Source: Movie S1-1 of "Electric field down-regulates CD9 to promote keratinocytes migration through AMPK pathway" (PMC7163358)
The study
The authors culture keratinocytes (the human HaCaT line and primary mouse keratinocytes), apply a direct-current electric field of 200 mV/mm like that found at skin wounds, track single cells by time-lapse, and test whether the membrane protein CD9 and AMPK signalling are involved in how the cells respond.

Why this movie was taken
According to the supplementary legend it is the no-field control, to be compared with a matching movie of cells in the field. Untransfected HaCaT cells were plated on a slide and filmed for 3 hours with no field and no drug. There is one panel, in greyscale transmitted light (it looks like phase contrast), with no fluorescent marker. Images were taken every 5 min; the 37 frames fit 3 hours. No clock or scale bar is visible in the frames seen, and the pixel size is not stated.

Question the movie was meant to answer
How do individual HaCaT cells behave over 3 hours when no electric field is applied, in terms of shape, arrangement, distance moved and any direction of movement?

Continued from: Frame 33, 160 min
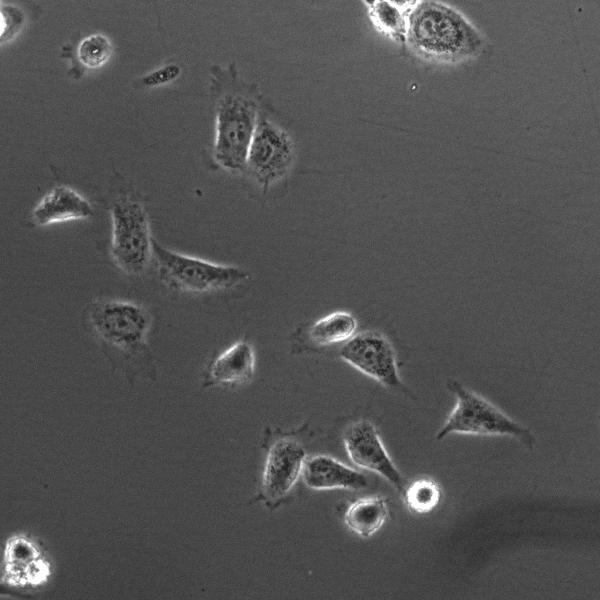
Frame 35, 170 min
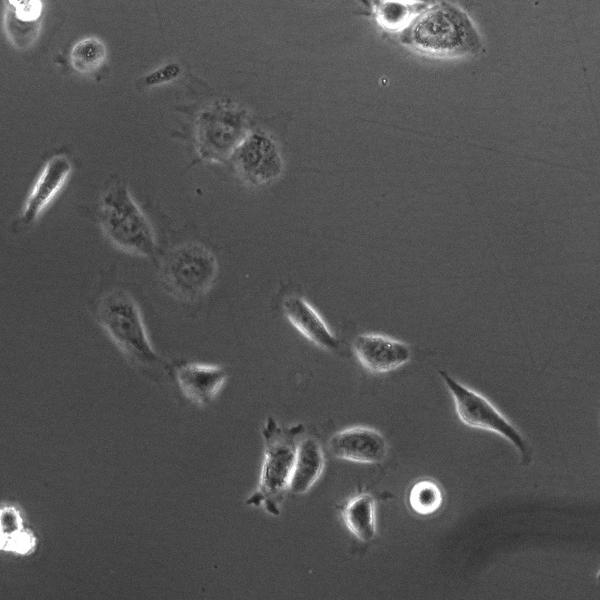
HaCaT cells again shed old polarity before building a new axis, most clearly in the lower group. The teardrop cell frees its tail from the round cell by 165 min, as expected for delayed rear release, but rounds and then lengthens almost crosswise, so the front inferred at 160 min did not persist. The neighbouring spindle broadens and swings alongside the spread cell, which narrows between ragged ends, probably still anchored there.

The oval and granular cell separate soon after touching: the oval turns, extends processes away and elongates, while the granular cell draws in its tail and shifts the opposite way. This fits contact inhibition. The small haloed cell instead contracts, then moves toward the left group and meets a cell extending a tapered tail.

The upper flat pair stays joined along a shorter border, so that contact is labile. The smooth sphere remains round without dividing; mitotic rounding stays possible. Headings remain mixed.

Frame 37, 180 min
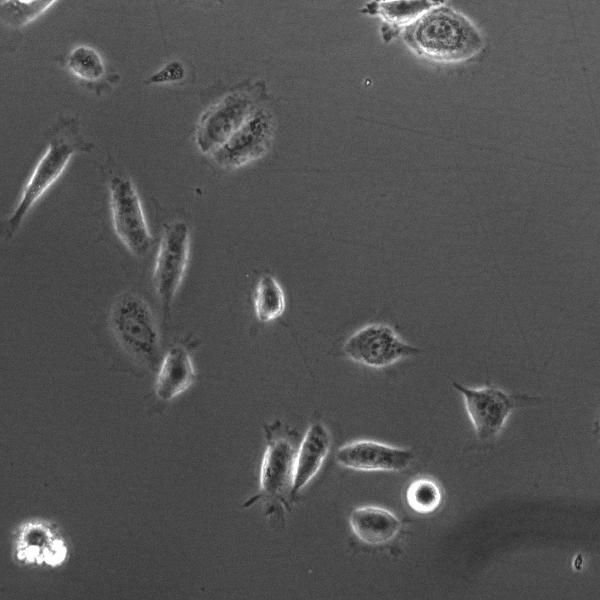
Over the last ten minutes the HaCaT cells are still moving and repolarising individually, with contact adding only local order. The compact oval above the granular cell shortens by 175 min and ends about its own length further from that cell, so its departure after touching persists. The granular cell broadens around a tail but barely advances. The lower-right spindle holds its axis until 175 min, then draws in and pushes its body out sideways, becoming three-pointed as a front probably forms across its old axis.

Neighbours also pack together. The upper flat pair slides back into a long, straight shared border, so its shrinkage at 170 min was temporary. In the left group, the round flat cell becomes a tailed spindle, while the small haloed cell rounds up, then swings alongside its neighbour as that cell's taper shortens.

The smooth sphere remains undivided, leaving mitotic rounding unresolved. Taken over the whole film, the cells are motile without a field and individually persistent only for a while, and their paths diverge widely. Their net displacements are not perfectly balanced, however: since 25 min they average just under one cell length away from the cell-free side of the field. The movie does not show what causes this lean.

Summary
HaCaT keratinocytes move by coupling actin-driven protrusion at a front to adhesion release and probable myosin contraction at the rear. Without a field, each cell makes and loses this polarity on its own. At 0 min round, triangular and elongated cells are mixed. Within 5 min many contract, spread or form probable blebs, and by 25–40 min some are clearly travelling. From 55 to 100 min, spindles, veils and tails form and collapse within 5–10 min. Contraction often precedes a new axis, although the crescent-shaped cell keeps its course through shape changes. Between 85 and 90 min one cell in the lower-left cluster becomes a bright granular mass and has probably died. From 110 to 160 min the small haloed cell, the former crescent, the former central cell and the triangular cell each move about one and a half to three of their own lengths, while most others end within one cell length. Contact has mixed effects: some cells separate, others align or slide together, as in the lower group at 90 and 150 min. By 180 min the cells are still motile and differently oriented, and no division was seen.

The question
Without a field, individual HaCaT cells change shape repeatedly and crawl with brief persistence along diverging paths. Shape ranges from spheres to spindles and broad flat cells; arrangement ranges from single cells to short-lived pairs and small groups. Distance varies: from 25 min on, the haloed cell and the former crescent end roughly four to five lengths from where they began, whereas the granular cell and the broad upper-right cell end near their starting places. Typically, net displacement is only about a third of the path travelled. Direction is scattered but not perfectly balanced: across 21 tracked cells the net shift averages just under one cell length away from the cell-free side, and the 11 cells that shifted most along that axis all went that way. A floating particle drifts the same way overall, so slow medium flow is possible, as are contact effects; the cells touch and are not independent, and another no-field movie from the study, of vector-treated cells, shows no such lean. The movie therefore answers shape and arrangement clearly, distance only in cell lengths because there is no scale, and direction only for one small field. It cannot show the electric field's effect.

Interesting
First, a small dark, granular body beside the upper group changes from round (0, 55 min) to spindle (140 min) to wedge (180 min) and shifts position. It may be a cell fragment with its own working actin cortex; confidence is low. Early neighbours could have pulled it, but at 180 min no visible contact remains and it still changes shape. DNA and live-actin labels would test this.

Second, two cells round up with different outcomes. The knobbed lower-right cell keeps probable blebs at 90 and 140 min, then is a smooth sphere at 160–180 min; it could be entering mitosis or detaching. The bright mass in the lower-left cluster instead never respreads, and at 165–180 min it appears as bright lobes against a rounded cell with a dark centre, perhaps a corpse stuck to, or being engulfed by, its neighbour. The shape changes are clear, the causes uncertain. Histone, annexin V and membrane-integrity markers would separate them.

Third, the upper flat pair builds, shortens and rebuilds a straight border (150–180 min), perhaps through labile cadherin adhesion. The border is clear, its molecules unknown. E-cadherin imaging with calcium depletion or blocking antibody would test it.

